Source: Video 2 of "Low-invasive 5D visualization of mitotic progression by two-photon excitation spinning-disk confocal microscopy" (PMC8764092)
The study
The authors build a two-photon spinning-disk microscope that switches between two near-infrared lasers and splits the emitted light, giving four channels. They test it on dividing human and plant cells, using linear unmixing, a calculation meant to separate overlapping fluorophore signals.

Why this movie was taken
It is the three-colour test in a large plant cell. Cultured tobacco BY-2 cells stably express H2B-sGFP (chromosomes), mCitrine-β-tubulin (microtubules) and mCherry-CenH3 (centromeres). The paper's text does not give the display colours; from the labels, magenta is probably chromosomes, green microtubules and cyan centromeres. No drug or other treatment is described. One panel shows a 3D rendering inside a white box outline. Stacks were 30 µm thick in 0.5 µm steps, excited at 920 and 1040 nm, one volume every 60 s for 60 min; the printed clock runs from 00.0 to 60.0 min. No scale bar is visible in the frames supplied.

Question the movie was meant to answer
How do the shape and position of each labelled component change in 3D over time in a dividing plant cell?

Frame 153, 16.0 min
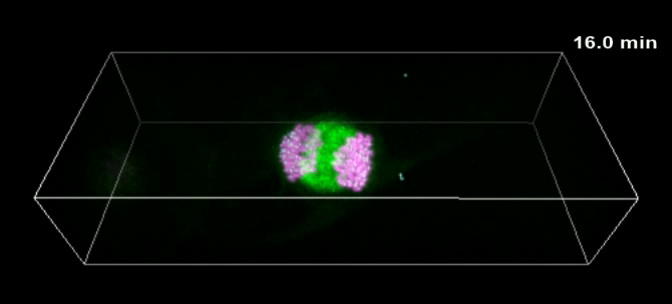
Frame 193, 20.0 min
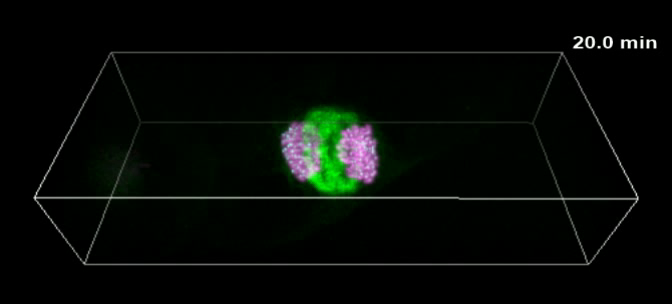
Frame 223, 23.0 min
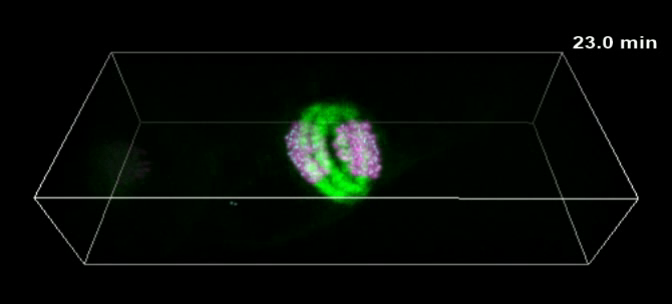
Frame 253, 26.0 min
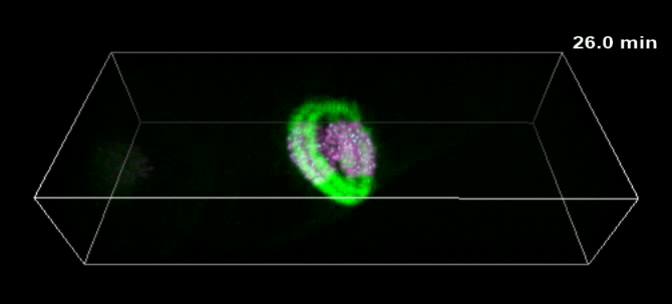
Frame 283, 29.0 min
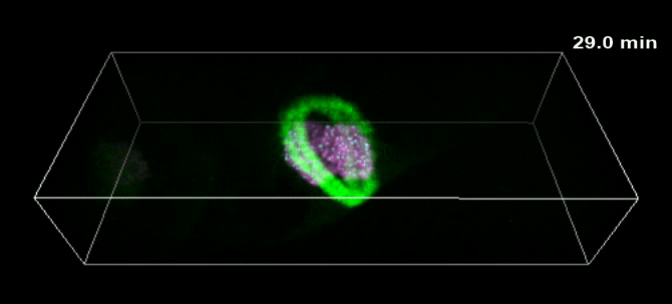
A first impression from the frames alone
The whole division apparatus turns as one unit without visible polar microtubules to turn it. Seen: both sister sets and the barrel swing together between about 16 and 26 min, and the sister spacing shortens in this view, while the neighbouring nucleus and the faint cell outline stay put. During the turn tubulin is concentrated in the barrel, and no distinct strands link the chromosome sets to the cortex; such strands appear only from about 38 min. Inference: the force probably comes from something unlabelled, such as actin linking the phragmoplast margin to the cortical division site, or from microtubules too sparse to display. The turn begins before the ring is clearly hollow, so it need not depend on ring expansion.

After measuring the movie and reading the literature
Plant division apparatus turns together in late division
In one dividing tobacco cell, the two separated chromosome sets and the microtubule barrel between them swing together by about 50 degrees in the movie's view over roughly ten minutes, with no similar swing seen in the cell's surroundings; what drives the turn was not tested.

The true 3D angle, the driver and the target of this turn could not be tested: calibrating the camera from the drawn box failed, and actin and the division site are unlabelled. What follows concerns one of the two plant cells filmed.

In that cell both daughter chromosome sets and the microtubule barrel between them turn together. The sets' long axes lie at about -20 degrees from vertical at 11-13 min, about -15 at 16 min, near zero at 18 min and +32 at 25 min, then creep to +40. The two sets stay within about nine degrees of each other. The metaphase plate stood near -2 degrees, so the apparatus first tilted the other way and part of the turn is a return.

Fig. 3C shows this cell from another side. There, read by eye, the plate leans top-right early and top-left at 32 min, while the box lines keep their slopes. This argues against a projection effect. The shorter spacing may be turning, real approach, or both.

The surroundings show no matching swing: the cytoplasm patch holds 23-26 degrees for most of the turn. This control is imperfect. The neighbour's centroid drifts about five pixels upward, its rotation was not measured, and my registration of it was spoiled by box lines.

No thick polar strands are visible during the turn. The ridge filter's top percentile stays at baseline and rises clearly with the strands at 38-42 min. Against full absence, ridge pixels show a small excess at 17-20 min, and stretched images show one or two faint spikes. Sparse microtubules remain possible; the result gives no positive support for actin.

One inference of the reader is not supported. The turn begins before the ring looks hollow, but tubulin extent already grows from 37 px at 9 min to 63 at 16 min and 98 at 28 min, so dependence on expansion remains open.

The other plant cell shows no comparable turn: its plate and right set hold steady, although its left set drifts by about 20 degrees, and the recording ends at 22 min.

The paper displays the tilt in Fig. 3C, and the passages found do not mention it. The nearest paper I opened reports cambium spindles far more variable than their late phragmoplasts; others link actin and myosin to guidance. A BY-2 time-sequence study cited in a check could not be opened and may already contain this. I judge it a clear but single, unremarked example of a known kind.

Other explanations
1) Whole-cell or sample rotation. Against: no matching swing in cytoplasm patch or wedge. For: neighbour centroid drifts about 5 px and its rotation is unmeasured; the fixed box is drawn and tests only the camera. About 5%.
2) Apparent turn from shape change in an oblique projection. Against: both sets, their joining line and the ring change together, and Fig. 3C shows the same sense from another side. About 4%.
3) Sparse cortical or polar microtubules as driver. For: a small excess of ridge pixels at 17-20 min, faint spikes, and poor sensitivity: a blind zone of about 5 px, saturated barrel, compression; strands below about a third of the late ones would be missed (my estimate). Against: no bundle seen. About 30% as at least part of the driver.
4) Actin/myosin link at the phragmoplast margin. For: published myosin VIII/actin guidance. Against: nothing in this movie tests it. About 40%.
5) Passive turn through asymmetric expansion or confinement. For: tubulin extent grows before and throughout the turn. Against: no contact with the cortex was shown. About 30%. Drivers 3-5 can act together.
6) Shorter spacing as real approach of the sets rather than turning: by eye the spacing also falls in Fig. 3C between 19 and 32 min; not separable.

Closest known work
Nearest opened: PMC13539979 (by keyword). Arabidopsis cambium spindle angles vary broadly (mostly 30-80 deg) while disc phragmoplasts lie within 20 deg in late division, so late correction is implied; differs in tissue, and the angles I read were not a live 3D turn of one cell.
PMC4171706 (opened by keyword): in moss and BY-2, myosin VIII and actin guide phragmoplast expansion; mechanism differs from what is seen here, and no passage I read measures whole-apparatus turning.
PMC4410512 (review, opened by keyword): actin disruption misorients spindles and plates; it cites Kojo et al. 2014, 'Time-sequential observation of spindle and phragmoplast orientation in BY-2 cells with altered cortical actin microfilament patterning'. By title this is closest of all, but it was not found and not opened, so it may already contain the result.
PMC10291019 (not opened): OPAQUE1 and phragmoplast guidance in maize. PMC6959978 (not opened; abstract): telophase correction in mouse epidermis.
Left as new: only a timed angle record of one unperturbed BY-2 cell.

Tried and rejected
Camera calibration from the drawn box: with stated dimensions 128 x 63 x 30 um the fit misses by about 10 px; freeing parameters gives degenerate solutions, so no 3D angle is claimed. A check returned nothing. Phase correlations in a check, for both the outline and the neighbour, include static box lines and are discarded. Video 3 plate values before 6 min and after 18 min rest on few pixels. The ridge measure after about 31 min includes edges of the broken ring, so the 38-42 min control relies also on strands visible in a check.

